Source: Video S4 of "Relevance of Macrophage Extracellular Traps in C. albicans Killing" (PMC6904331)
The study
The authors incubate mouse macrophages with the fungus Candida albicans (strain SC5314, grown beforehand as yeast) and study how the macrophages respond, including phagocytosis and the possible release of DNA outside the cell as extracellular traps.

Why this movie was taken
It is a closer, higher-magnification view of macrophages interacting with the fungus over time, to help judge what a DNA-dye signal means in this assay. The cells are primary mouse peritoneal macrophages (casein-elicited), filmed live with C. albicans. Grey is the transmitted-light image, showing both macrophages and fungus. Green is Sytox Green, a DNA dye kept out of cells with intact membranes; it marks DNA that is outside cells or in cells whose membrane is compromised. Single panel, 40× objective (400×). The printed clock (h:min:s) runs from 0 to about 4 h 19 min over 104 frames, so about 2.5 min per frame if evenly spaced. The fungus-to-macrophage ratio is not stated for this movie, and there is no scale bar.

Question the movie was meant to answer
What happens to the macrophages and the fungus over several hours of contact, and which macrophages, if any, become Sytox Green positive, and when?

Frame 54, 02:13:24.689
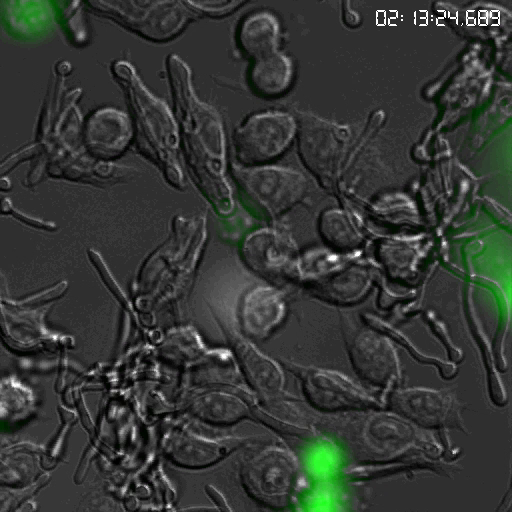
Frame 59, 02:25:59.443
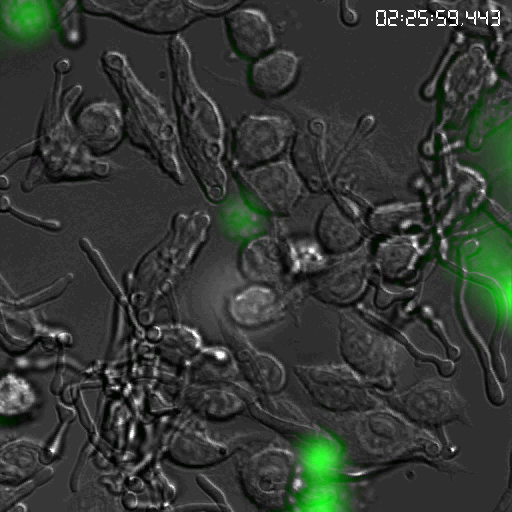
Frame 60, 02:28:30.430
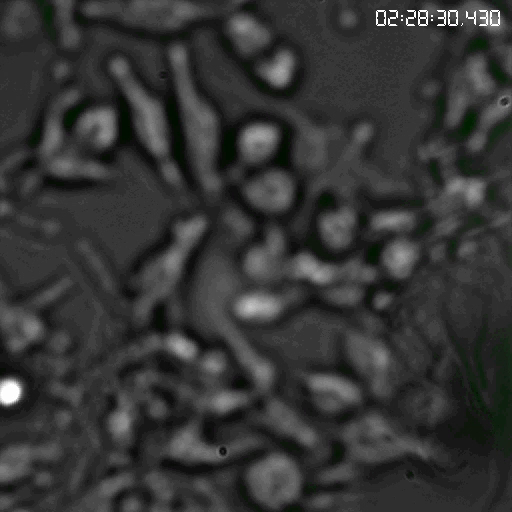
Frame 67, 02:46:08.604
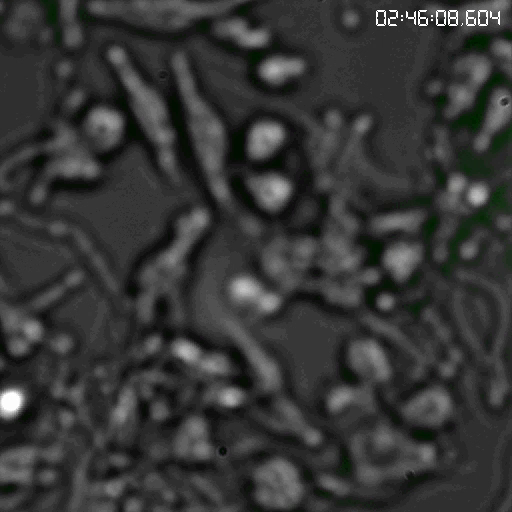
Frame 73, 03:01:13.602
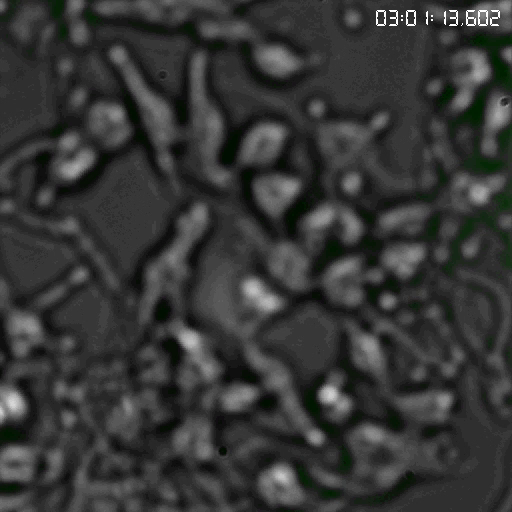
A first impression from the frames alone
A compact, intensely Sytox-positive body becomes a broad, faint, punctate disc and keeps that form for two hours. Seen: the central DNA is compact and very bright at 1:35-1:58. It shifts slightly toward its neighbours by about 2:05. By 2:11-2:13 it is a larger, much fainter disc with several discrete bright spots. The bottom Sytox patch and the cell outlines stay sharp over those minutes. The spotted disc is still there at 3:19, 3:39 and, more faintly, 4:19. Known: mouse interphase nuclei contain compact chromocentres that can look like bright spots with DNA dyes. Inference: a condensed dead nucleus may have swollen and lost DNA while keeping its heterochromatin foci. That would be a slow karyolysis-like change, and unlike trap release, which would be expected to disperse chromatin. Alternatives are that neighbours flattened or partly digested the corpse, or that a bright floating corpse tipped away and exposed a second, dimmer nucleus beneath it. The spots could also be transmitted-light granules showing through the overlay.

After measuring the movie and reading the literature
Dead cell's DNA glow dims; spots are granules
One dead macrophage's compact DNA glow became a dim, wider disc within about ten minutes, but its bright "spots" are granules seen in ordinary light, the DNA may have spread or merely gone out of focus, and the paper already shows this same cell.

Two tests limit this finding. There is no z-stack or raw channel, and a simulation shows that defocus alone could remove 22-50% of the light from my aperture. I therefore cannot say that DNA was lost.

What is seen is one event in one cell. The central macrophage corpse is Sytox-positive from the first frame, stays compact until 2:03, and becomes a faint, wider disc within two to four frames. Its half-signal radius rises from 16 to 20-26 pixels, and its signal within 38 pixels falls from at least 281k to 140-191k. Five other Sytox regions change by only -11% to +3% between frames 50 and 53, and transmitted light stays sharp, so this is not whole-field refocusing. Compared with a light-conserving blur of frame 49, the observed signal is 2-15 points lower and the edge narrower. That favours real spreading or loss, but weakly. The body shifts as it dims, partly rebounds at frame 56, and its granules soften, all of which would fit a tilt out of focus.

The feature that made the observation interesting does not hold. The overlay shows whichever is brighter, transmitted light or dye. The visible spots have strong contrast in red, which carries no Sytox, and little in green. In frame 84, none of five strong green peaks is dye-dominant, in a frame where injected foci of amplitude 20 were found in 34 of 40 trials. In frames 52-59 there is weak dye-dominant texture, mostly away from the visible spots, and the test has many false hits, so faint foci there are not excluded.

The two-hour persistence is weak: twenty frames are defocused, and the bottom regions also fade afterwards.

Video S3 gives no convincing repeat. One of 49 tracks halves abruptly and then recovers. A brief bright cell spreads at frames 25-26, but it had not been compact for hours.

The likeliest account is local spreading of chromatin from a dead cell (about 60%), with an out-of-plane shift as the main rival (about 30%). Active trap, passive lysis and triggering by the touching neighbour are untested.

The source paper already shows this cell in Figure 4.2B, and the late disc in Figure 4.3, and calls it a puffball-to-comet MET after 2 h 8 min. Nuclear enlargement followed by sudden DNA release is described in Candida-exposed monocytes and, as chromatin swelling, in neutrophils. What is left is a technical warning: the spots come from the overlay, and focus was not excluded.

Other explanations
(1) The body tilts or lifts out of the focal plane, about 30%. For: it shifts about 10 px at frames 49-50; blur reproduces most of the change; its granules look softer after frame 51; partial rebound; reversible dimming in 1 of 49 tracks in Video S3. Against: residual deficit beyond blur, narrower tails than blur, sharp neighbours. Needs a z-stack, which does not exist.
(2) Neighbours flatten over, squeeze or digest it, about 7% as sole cause. For: the yeast-bearing tip and a flattening cell meet it in the same frames. Against: no engulfment seen. n = 1, contact timing untested; could also trigger (1) or the best explanation.
(3) A bright floating corpse leaves, revealing a dim nucleus, <3%. Against: frame 51 is intermediate and the granular body persists.
(4) Preserved chromocentres, <5%. Against: strongest green peaks have green equal to red; 0 of 5 green-dominant in frame 84. For: weak green-dominant texture in frames 52-59 and poor sensitivity there.
(5) Display, bleaching or whole-field focus at frames 50-53, <3%. Against: the other 5 regions. After frame 80 whole-field focus or fading does contribute.

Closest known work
Nearest: PMC6904331 (source, opened): same cell and time, read as MET puffball-to-comet. Left as new: only the overlay warning and the signal/blur measurement.
PMC5233719 (opened): live human monocytes with C. albicans; nuclei enlarge, DNA decondenses and in several cases is suddenly released. Differs in cell type, confocal imaging and trap markers.
PMC6138659 (opened): human neutrophils; chromatin swells within minutes, then membranes rupture and DNA is released. Differs in cell type and stimulus.
PMC3934966 (opened): J774A.1 and peritoneal macrophages with C. albicans; trap-like structures from viable or dying cells, dying ones with enlarged nuclei; no such single-cell sequence in the passages read.
PMC8732379 (opened): time-lapse METs in THP-1 cells, different stimulus.

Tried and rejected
My first argument that blur would conserve the signal within 38 px was wrong: simulation shows 22-50% would leave that aperture, so the claim of DNA loss is withdrawn. Gaussian fits to restore the clipped peak were unstable (258-399k). Simple green-excess sums exaggerate loss because the overlay hides dye under brighter transmitted light. The injection test is uninformative in frames 52-59 (15-26/40 false hits) and useful only in frame 84. The Video S3 tracker missed the brief frame-25 case because its track was too short, and its one hit recovered. Frames 60-79 discarded as out of focus.

